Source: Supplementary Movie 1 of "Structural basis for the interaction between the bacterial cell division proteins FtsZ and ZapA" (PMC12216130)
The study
The authors use cryo-electron microscopy and high-speed atomic force microscopy (HS-AFM) on purified Klebsiella pneumoniae proteins to study how ZapA interacts with protofilaments of FtsZ, the bacterial tubulin homolog. No cells are present.

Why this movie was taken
It is the wild-type half of a comparison with an FtsZ mutant, F2A (phenylalanine 2 changed to alanine), filmed separately. FtsZ protofilaments were adsorbed onto mica and ZapA was added to the observation solution (0.1 mM GMPCPP, a GTP analogue; 13 μM ZapA), at room temperature. There are no fluorescent markers: a probe scans the surface, and brighter colour means greater height. Single panel; 1 frame per second, played at 5×; printed clock 0 to 20 s; scale bar 100 nm. The identification as the wild-type movie rests on the file order and caption; nothing printed in the frames names the protein.

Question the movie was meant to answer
With ZapA in solution, is ZapA seen on wild-type FtsZ protofilaments, and if so where and for how long?

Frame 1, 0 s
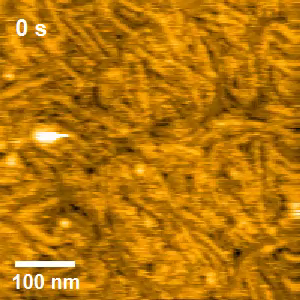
FtsZ, the bacterial tubulin homolog, polymerises head to tail with GTP into single-stranded protofilaments. In dividing cells these gather at midcell into the Z ring, which recruits and guides the septum-building machinery. ZapA, known from other work to act as a tetramer with FtsZ-binding heads at both ends, bridges neighbouring protofilaments and keeps the ring coherent. Here only the purified proteins are present, and GMPCPP, which is hydrolysed slowly, should favour intact polymer. The experiment asks whether ZapA from solution lands on wild-type filaments, and how long it stays; the F2A comparison tests whether FtsZ's N-terminal phenylalanine matters for that contact.

At the start, FtsZ already covers the mica as a crowded mat of thin, gently curving protofilaments, locally running side by side in patches of differing orientation. That alignment could come from crowding on the surface as well as from ZapA bridging. A few taller particles rise above the mat. The smaller ones, roughly 15–20 nm across, are plausible ZapA candidates, although the enlarged one lies in a low patch bordered by curved filaments rather than clearly on one. The much taller, streaked particle is more likely an aggregate or loosely held material. Height alone cannot identify ZapA, and one frame gives no residence time.

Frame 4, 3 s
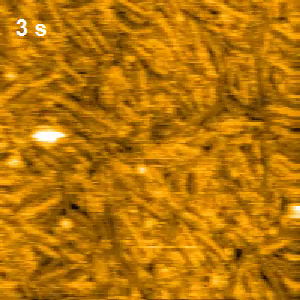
The FtsZ mat holds together over these three seconds while its protofilaments shift locally, and no tall particle clearly lands and stays. The broad domains of aligned filaments keep their orientation; individual filaments appear to change course between scans, though part of that is scan noise. A narrow gap between filaments right of the mat's centre becomes distinct by 1 s and persists. This probably reflects weakly adsorbed polymer flexing or sliding, perhaps nudged by the probe, since subunit loss cannot be resolved.

The compact particles near the centre, in the low patch and at the left border (two of them) remain at the same sites in every scan, giving each at least 3 s of residence. If they are ZapA, they are held longer than a passing encounter; surface-stuck protein or small aggregates would look the same. A lower bump directly below the central particle also recurs, flattening at 3 s. Another, low and to the right near a small hole, is smeared at 2 s and about 8 nm from its starting place at 3 s while the surrounding mat stays in register, so it is probably carried by a moving filament or slides on one. Subsecond visits could be missed. The tallest particle also stays put, which weakens my "loosely held" reading.

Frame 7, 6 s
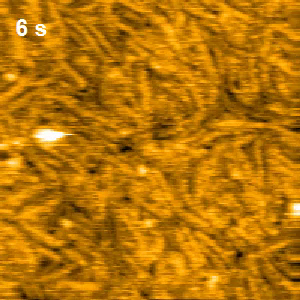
The FtsZ mat keeps its large-scale arrangement while a slit opens beside the central particle, and several compact particles stay at their sites, so any ZapA among them is held for seconds. The central and low-patch particles recur in every scan, extending their minimum residence to 6 s, as do the two at the left border. A third spot, directly below the central one, is faint at 3 s and stands out from 4 to 6 s. Because the same site was already raised from 0 to 2 s, this looks like a particle or filament crossing changing height rather than ZapA arriving. The lower-right particle is about 10 nm from its starting place at 4 s, beside a small pit, and returns close to it by 6 s, standing taller. That excursion fits protein carried by flexible polymer better than protein stuck to mica.

Protofilaments part beside the central particle at 4 s, nearly close the slit at 5 s and leave it deep at 6 s. Meanwhile the gap right of centre becomes much less distinct, and the deep hole in the low patch shallows after 4 s. Neighbouring filaments probably flexed or slid; GMPCPP should limit hydrolysis-driven disassembly, and no filament end can be followed growing or shrinking.

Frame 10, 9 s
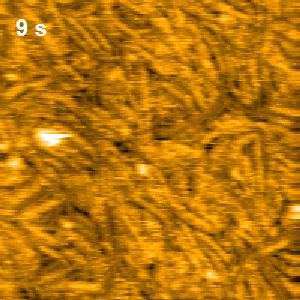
ZapA, if it is among the small particles, shows long stays on the FtsZ mat, while the short ones remain ambiguous. The central, low-patch and left-border particles hold their sites in every scan, raising their minimum residence to 9 s, and the lower-right one now stays nearly still. The third candidate is visible at 7 and 8 s and blends into the surrounding filaments by 9 s. Its site has risen and dipped since the start, so height fluctuation explains this better than release. A low bump right of centre, present since the start, sharpens into a compact particle at 8 s and flattens again by 9 s. Another spot, near the upper border among aligned filaments, rises from little more than background at 6 s to a small particle at 7 and 8 s and is weaker at 9 s. It is the nearest thing to a ZapA landing here, though a filament crossing could do the same.

The FtsZ protofilaments keep rearranging within stable domains. A small hole low and to the right closes over at 9 s, while a dark slit in the low patch deepens again by 8 s, which favours reversible flexing or sliding of polymer over net loss. The tallest particle keeps its site but is cut into changing streaks at 8-9 s, so it may be anchored material with mobile parts, although tip tracking could contribute.

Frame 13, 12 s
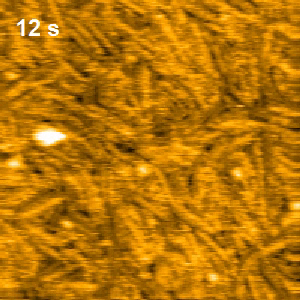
The FtsZ mat brings a candidate site right of centre to its greatest prominence yet, but this is not a clean ZapA arrival. Among curved protofilaments, the bump that sharpened at 8 s is flatter at 9 s, compact at 10 s, lower at 11 s and distinctly tall at 12 s. A ZapA held on a flexing filament would behave this way; so would repeated rebinding, or a filament crossing that moves up and down. A spot some 80 nm farther below it is raised only at 10 s, and the one near the upper border is visible at 10 and 11 s and weak at 12 s.

The central, low-patch and left-border particles have now held for at least 12 s, as expected of stable binding or of protein stuck to the surface. The third candidate is visible at 10 and 11 s and weak at 12 s, fluctuating as before. The lower-right particle stands tallest at 11 s, and the one cut by the right border drops in height at 12 s.

The domains persist while the gap right of centre deepens at 11 and 12 s and the low-patch slit becomes shallower, so neighbouring spaces change independently, as expected of locally flexing polymer. The tallest particle is compact again, favouring tip tracking for its earlier streaks.

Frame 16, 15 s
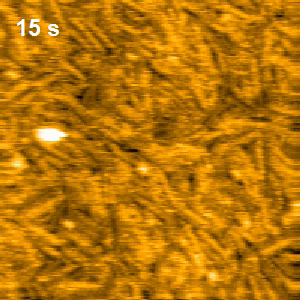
ZapA, if it forms the candidate right of centre, loses prominence without clearly leaving the FtsZ mat. The particle that was tall at 12 s is lower at 13 and 14 s, and by 15 s it is an uneven ridge beside a dark notch, yet the site stays raised above its surroundings. A supporting protofilament sinking or shifting explains this at least as well as release, because the filaments around it change course and the same site had already risen and fallen. The spot about 80 nm below it is weak at 13 s, undefined at 14 s and distinct at 15 s; it was also raised at 10 s, so this is not a clear arrival either.

The central, low-patch and left-border particles reach at least 15 s, with the central one varying in height without moving. The third candidate is visible again at 13 and 14 s and faint at 15 s, favouring height fluctuation over a single release. The particle cut by the right border is lowest at 13 s and partly recovers by 15 s, which also looks like changing height. The gap right of centre shallows at 14 s and reopens by 15 s, further support for reversible filament flexing.

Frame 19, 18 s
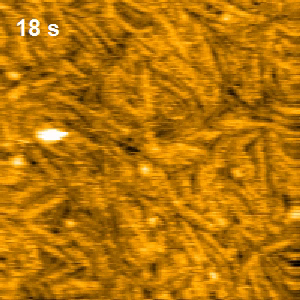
ZapA may make a brief visit to the FtsZ mat at 16 s. A compact particle, about 10 nm high along the slow scan direction, appears just below the ends of the parallel filaments in the upper-left domain, where there is only a low, diffuse patch at 15 s and again at 17 s. It spans several scan lines, unlike a one-line flash, and its stay is under 2 s. That suits the roughly 1 s lifetime measured for E. coli ZapA on membrane-bound FtsZ (PMC6917738), but a single scan cannot exclude other protein or a filament lifted briefly.

The candidate right of centre, an uneven ridge at 15 s, is compact again at 16 s, lower at 17 s and a rounded bump hugged by curved filaments at 18 s. The third candidate is visible at 16 s, fainter at 17 s and distinct at 18 s. ZapA moving up and down with flexible polymer fits both, though rebinding or filament crossings could look the same. The spot distinct at 15 s weakens and is lost by 17 s.

The central, low-patch and left-border particles reach at least 18 s at fixed sites, so only a lower limit on their stay is available. The protofilaments narrow the gap right of centre after 16 s while the slit near the central particle widens, as expected of local flexing without net polymer loss.

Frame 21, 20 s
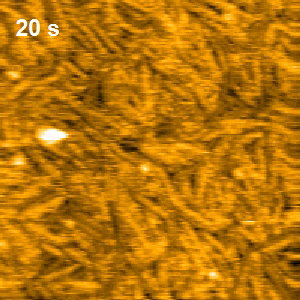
ZapA, if it forms the persistent particles, is still held on the FtsZ mat when recording ends. The central, low-patch and left-border particles recur through 20 s, so their stays are limited by the movie. The central one is drawn into a one-line streak at 19 s but compact at the same site at 20 s, suggesting a loose attachment or brief probe disturbance. The right-of-centre candidate remains a low bump merging with a filament, and the third becomes faint, as expected of height fluctuations as much as unbinding. The spot near the upper border is raised again at 19 s. A single-line flash at 20 s falls on the site that was distinct at 15 s; it could be a subsecond visit, a probe event or noise. The particle cut by the right border is no longer seen at 20 s, but drift and its earlier height changes make this a poor case for release.

The FtsZ protofilaments open two pits above the tallest particle at 19 s, with a slit there at 20 s, while the domains persist.

So few lasting particles at 13 μM ZapA could mean that most visits are too brief to image, as the roughly 1 s lifetime of E. coli ZapA on FtsZ would suggest (PMC6917738), or that crowding and mica hide binding sites. Specificity needs the F2A comparison and a scan without ZapA.

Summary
FtsZ polymerises head to tail into protofilaments that build the bacterial Z ring; ZapA, a tetramer with FtsZ-binding heads at both ends, can bridge them. Here GMPCPP favours intact polymer, with ZapA free to land from solution. From 0 to 20 s, FtsZ forms a crowded mat whose locally aligned domains persist. Individual protofilaments fluctuate, but most scan-to-scan differences are noise or reversible: fine-scale similarity is 0.78 between successive scans and still 0.70 across 20 s. The gap right of centre narrows and reopens repeatedly, as expected of weakly adsorbed polymer flexing or sliding, perhaps helped by the probe. Net growth or loss cannot be followed.

Four small compact particles (central, low-patch and two at the left border) hold their places within about 2 nm from 0 to 20 s, once a common drift of about 7 nm is removed. A lower-right one strays about 10 nm at 2-5 s, returns and stays. Other candidates fluctuate at fixed sites: the one right of centre, a bump from the start, is compact at 8, 10, 12 and 16 s and low in between. Flexible polymer carrying ZapA, or crossing filaments, could cause this.

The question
The movie answers only partly. The authors' caption reports multiple ZapA molecules bound here. Particles that could be ZapA do sit on or among presumed wild-type protofilaments, but height alone does not identify them. The lasting ones stay at least 20 s; neither arrival nor departure was seen, so surface-stuck protein or aggregates remain possible. The right-edge particle dims from 12 s and is gone at 20 s; drift toward that edge explains only part of this, but a partly cropped particle is a poor case for release. The best case for a brief visit is at 16 s, beside the parallel filaments of the upper-left domain, absent from the scans at 15 and 17 s and so shorter than 2 s. No preferred filament site is clear. In the F2A movie I find only one small lasting particle, in line with its caption of no ZapA binding, although ZapA and nucleotide concentrations and display scaling differ (27 μM and 1 mM there). A no-ZapA control is still needed.

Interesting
1. Lasting particles are few despite 13 μM ZapA, and their stays are long: E. coli ZapA on membrane-bound FtsZ lasts about 1 s (PMC6917738). The immobile ones may be stuck protein or clusters, with ordinary visits mostly too brief to image; ZapA may also coat filaments too evenly to stand out. Low confidence. Titrate ZapA, image faster, and compare filament heights before and after adding it.

2. Aligned protofilaments, notably the parallel group in the upper-left domain, persist. ZapA bridges could stabilise them, but the F2A mat, reported without bound ZapA, is also extensively aligned, so crowding and mica adhesion may suffice. The persistence is fairly certain, its cause is not. Compare spacing and lifetime with and without ZapA, and with a ZapA that cannot form tetramers.

3. A gap beside the central particle, slight at 0 s, opens at 4 s, nearly closes at 5 s, and stays open from 6 to 20 s, unlike the reversible gap farther right. Filaments may be pulling together locally, or the probe may be parting them. Moderate confidence in the opening, low in the cause. Vary probe force and record for longer.

